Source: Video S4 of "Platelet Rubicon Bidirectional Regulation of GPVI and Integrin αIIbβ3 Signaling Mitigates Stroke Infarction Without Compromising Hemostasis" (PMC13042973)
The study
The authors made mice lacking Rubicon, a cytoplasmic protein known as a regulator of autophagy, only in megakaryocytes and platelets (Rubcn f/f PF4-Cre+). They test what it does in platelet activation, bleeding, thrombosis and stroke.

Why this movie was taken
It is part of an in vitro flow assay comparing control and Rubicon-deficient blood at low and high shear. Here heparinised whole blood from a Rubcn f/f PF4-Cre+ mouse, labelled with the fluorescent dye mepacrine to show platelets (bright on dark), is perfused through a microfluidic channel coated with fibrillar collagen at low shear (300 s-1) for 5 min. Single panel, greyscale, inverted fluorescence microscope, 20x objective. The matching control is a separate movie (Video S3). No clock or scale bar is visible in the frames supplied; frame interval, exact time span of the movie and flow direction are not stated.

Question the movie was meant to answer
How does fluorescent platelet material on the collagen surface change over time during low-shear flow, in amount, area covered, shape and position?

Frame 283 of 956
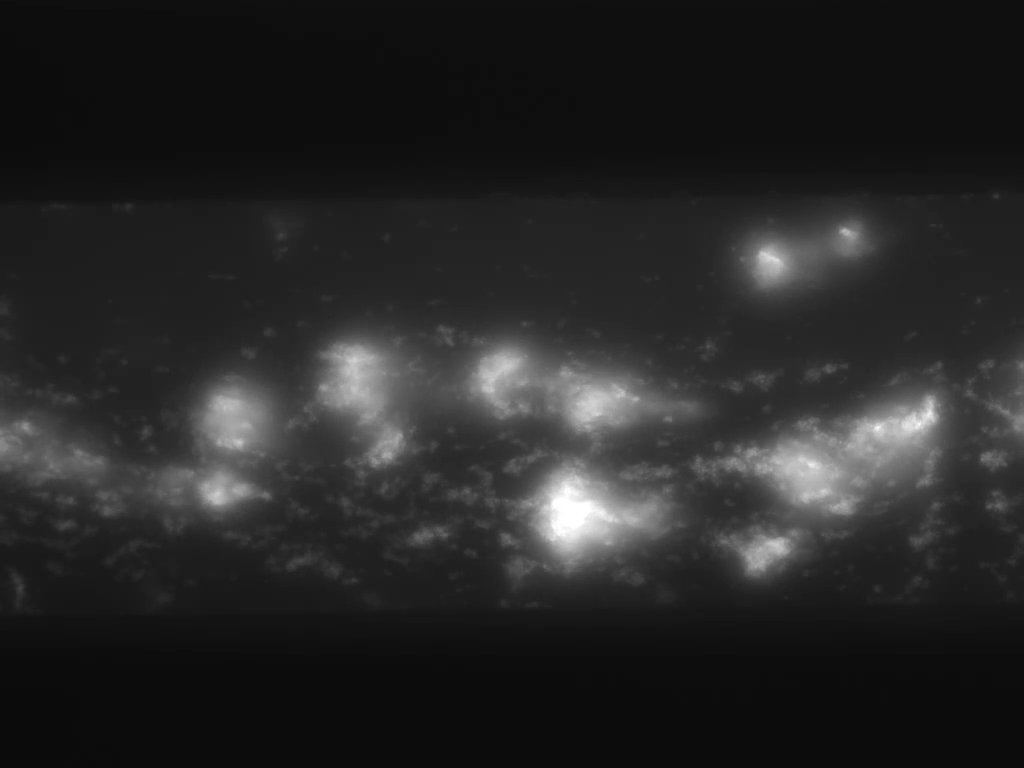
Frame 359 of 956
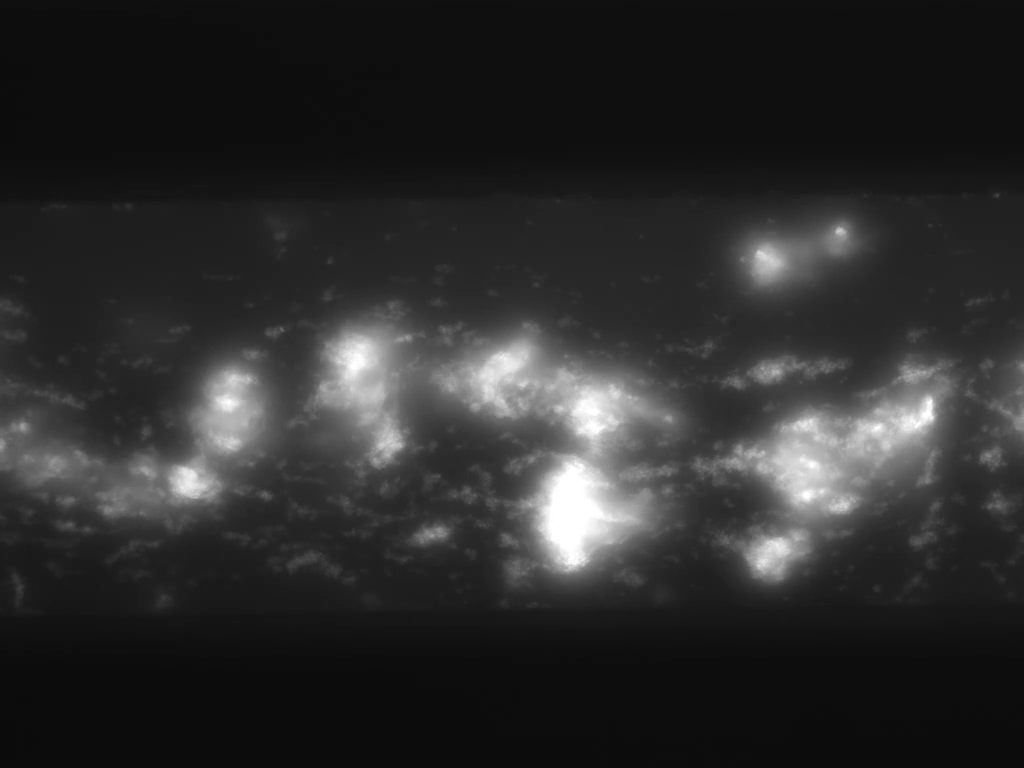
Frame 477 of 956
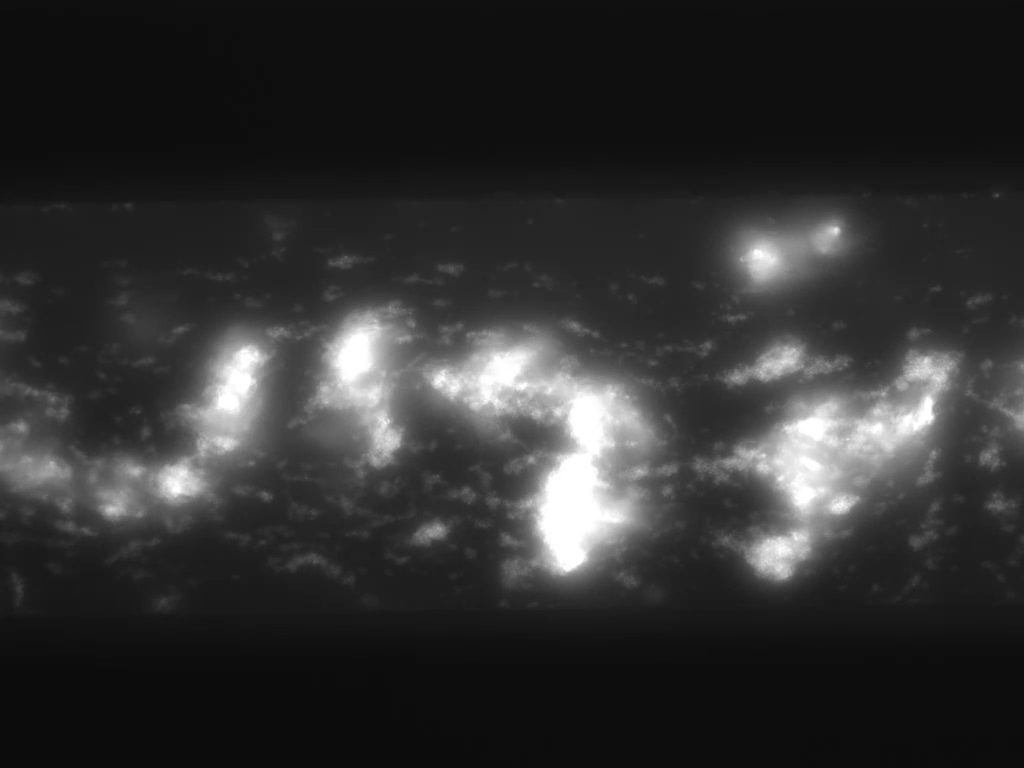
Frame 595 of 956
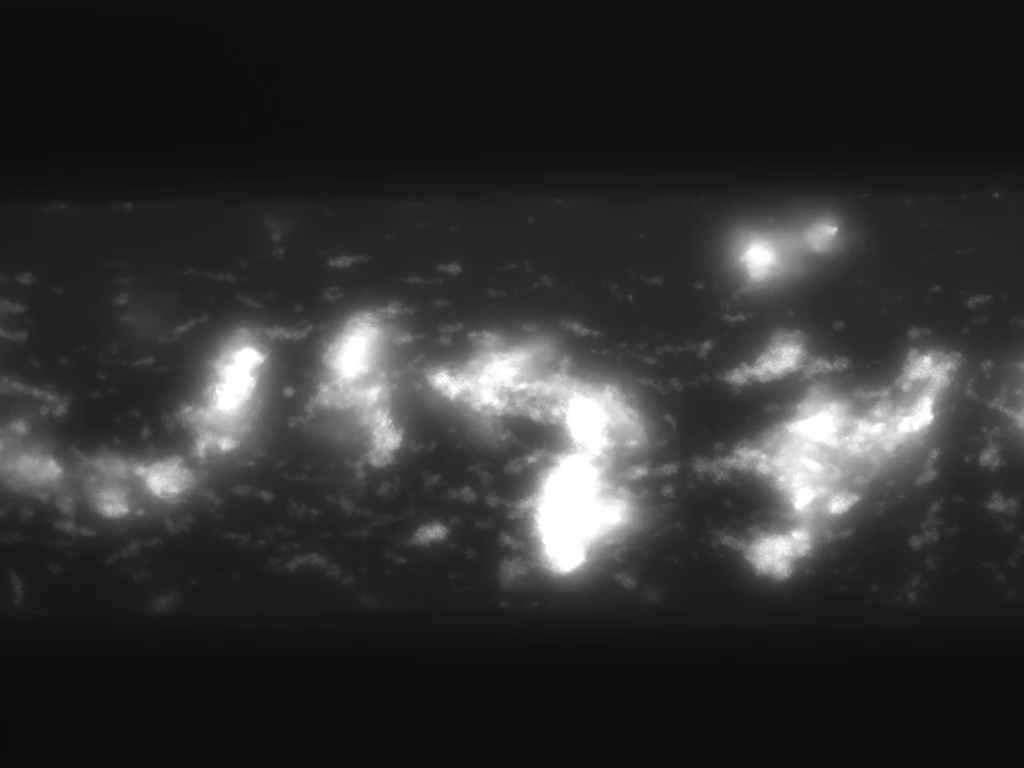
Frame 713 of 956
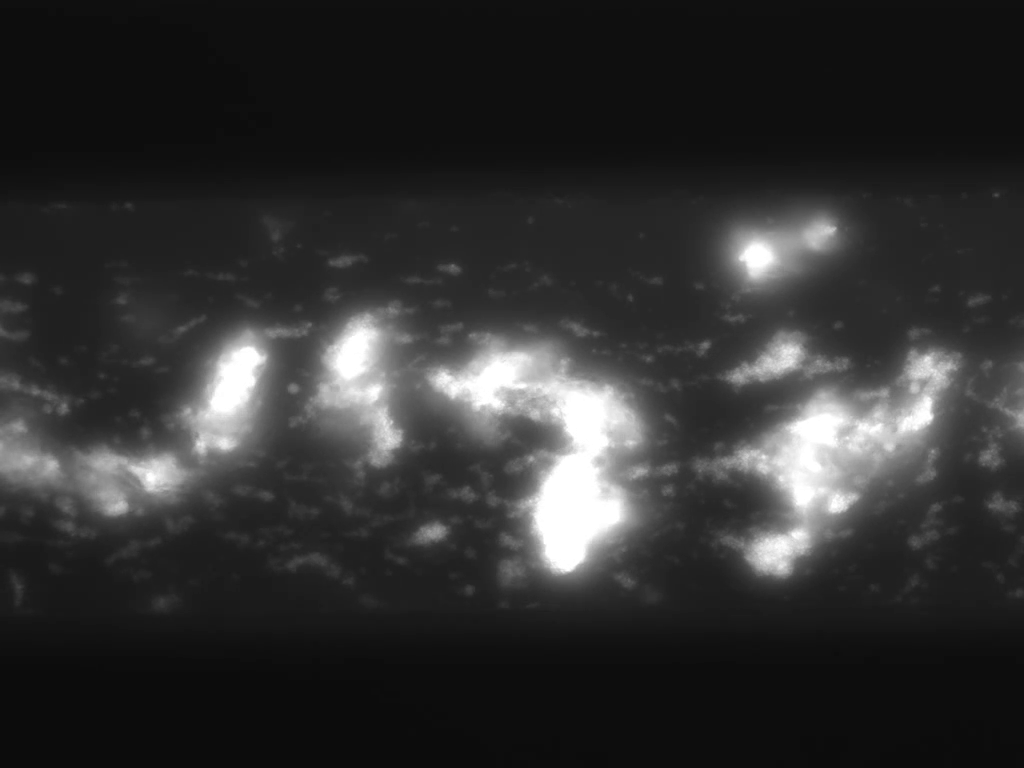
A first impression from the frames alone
Thrombi elongate across the flow and join into a crosswise arch. Seen: the spindle starts aligned with the flow and tailed, then becomes a tall oval set crosswise by frame 359 and bridges to its neighbour by frame 477, making a hooked mass. The rounded thrombus near the upstream end also becomes a tall slanted bar. Established: deposits on collagen often trail downstream along the flow. Inference: protruding flanks may collect more platelets, or slowed flow and retained ADP and thromboxane between neighbours may drive lateral joining. An arch across the channel would redirect flow, which could feed back on where platelets land next. Underlying collagen fibres lying crosswise could give the same shape.

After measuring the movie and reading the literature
Two of eight platelet clumps grow crosswise
In one movie of slow-flowing blood lacking platelet Rubicon, two of eight clumps on collagen ended as bars set across the flow, while another clump rounded up and met its neighbour in a hook; all-round growth, already described at this flow rate, accounts for most of this but not for the bars.

What cannot be tested comes first: this is one field per genotype, with no collagen image, depth or flow map. Causes are inferred, and nothing here can be assigned to Rubicon.

Blood arrives at about frame 13-15 and flows left to right. Within seconds, bright spots mark most sites where thrombi later stand.

The first reader's 'oval' does widen. It begins 36 px across and 99 px along the flow and reaches 115 by 117 px at frame 359. That is round rather than crosswise; only its nearly saturated core looks tall. Its upper and lower fronts advance equally while the downstream side later shortens. Much of the change precedes frame 283.

Counting all the larger masses at three thresholds, 2 of 8 are truly crosswise at frame 477: the left bar and the mass beside it. The oval and the slanted thrombus fail, and the control movie gives 0 of 4. The left bar is the clear case, turning from a streak at 1 degree to a bar twice as long as wide at 70 degrees. Both bars grew mainly upward and upstream. A second bright focus in the left bar means that a stacked clump may have contributed.

One pair joins. Between frames 359 and 417 the oval and the mid-channel mass become linked by a narrow neck, with texture before saturation. Contact at different heights is not excluded. Gaps farther left remain, so this is a hook, not an arch.

Does the surface draw the shape? The neck lies over an early crosswise string of platelets. The bar's upper half does not: early signal there was zero, where the same detector recovered 35 of 40 faint test spots. The oval's flanks were also sparse. Platelet-free collagen remains possible.

The control's main thrombus rounds up too, from ratio 3.9 to 1.3, though three smaller control masses stayed elongated. A published description fits the oval: at 300/s aggregates begin as symmetrical islands that grow radially, at 1500/s they elongate with flow (PMC13218622). Growth beyond the reactive surface, favouring upstream, is also described (PMC8827456). Neither accounts for crosswise bars.

The source paper prints this field in Fig 2G and measures only area. Most of the finding is ordinary low-shear growth and crowding. What is left is why two clumps became bars, one over seemingly bare surface. Labelled collagen, depth and flow maps over many fields would decide it.

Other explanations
1. Crosswise collagen. For: mass positions appear within seconds of blood arrival (frames 21-31 against about 477, r=0.19, shifted-map maximum 0.13; frames 61-69 r=0.25, maximum 0.11; pre-blood 0.00); the bridge overlies an early string. Against: upper bar area had 0.0% early platelet signal, and the same detector found 35 of 40 injected faint spots (4 grey levels) and 40 of 40 brighter ones there; oval flanks 1-5% against 5-9%; a crosswise string at x~930 formed no comparable bar. Early platelets are only a proxy, so platelet-free collagen is not excluded. About 50% for the bridge site, 15% for bar and oval shape. Not tested for the second mass.
2. Glare or saturation. For: the oval's crosswise look depends on threshold. Against: bridge has a local peak and texture; both bars hold at three thresholds. About 15% as the whole bridge. Contact at different heights not excluded.
3. ADP/thromboxane between neighbours: not measured; the oval grew as fast away from its neighbour. About 10%.
4. Deflected flow or better supply toward mid-channel shaping the bars. For: both grew mainly upward and upstream. Against: no flow map. About 35% for the bars.
5. Fusion of two stacked clumps making the left bar. For: two bright foci. Against: steady front. About 20%.
6. Rubicon-specific habit: untestable with one field each; 2 of 8 against 0 of 4 is no evidence. About 5-10%.

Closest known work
Nearest: PMC13218622 (opened by keyword): at 300/s initially symmetrical islands growing radially, at 1500/s elongated along flow. Same: low-shear all-round growth. Differs: collagen peptide surface; no crosswise bars or pairwise fusion in the passages read.
PMC8827456 (opened by keyword): growth beyond the reactive surface, preferentially upstream. Same: growth over bare surface. Differs: model of a single patch.
PMC4627739 (opened by keyword): growth form set by balance of adhesion and transport along flow. Differs: no sideways axis.
PMC12960359, PMC7037340, PMC6682619: opened by keyword, nothing on orientation or fusion in the passages returned.
Left as new: two crosswise bars in one field, one over surface with no detectable early platelets.

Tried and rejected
Misplaced oval box, redone. Drift or splice: rejected. Pure glare bridge: not favoured. Collagen template for bar and oval flanks: not supported by the early-platelet proxy, with a positive control. Attraction between neighbours: no asymmetry toward the neighbour. Oval as a crosswise body: failed the three-threshold count. Level-90 fronts above the oval after 309 and level-140 after 389 include the fused neighbour and were not used. A lower-left clump seems to shift upstream about 100 px; growth and movement were not separated. Not possible with these files: collagen imaging, depth, flow map, replicate fields.

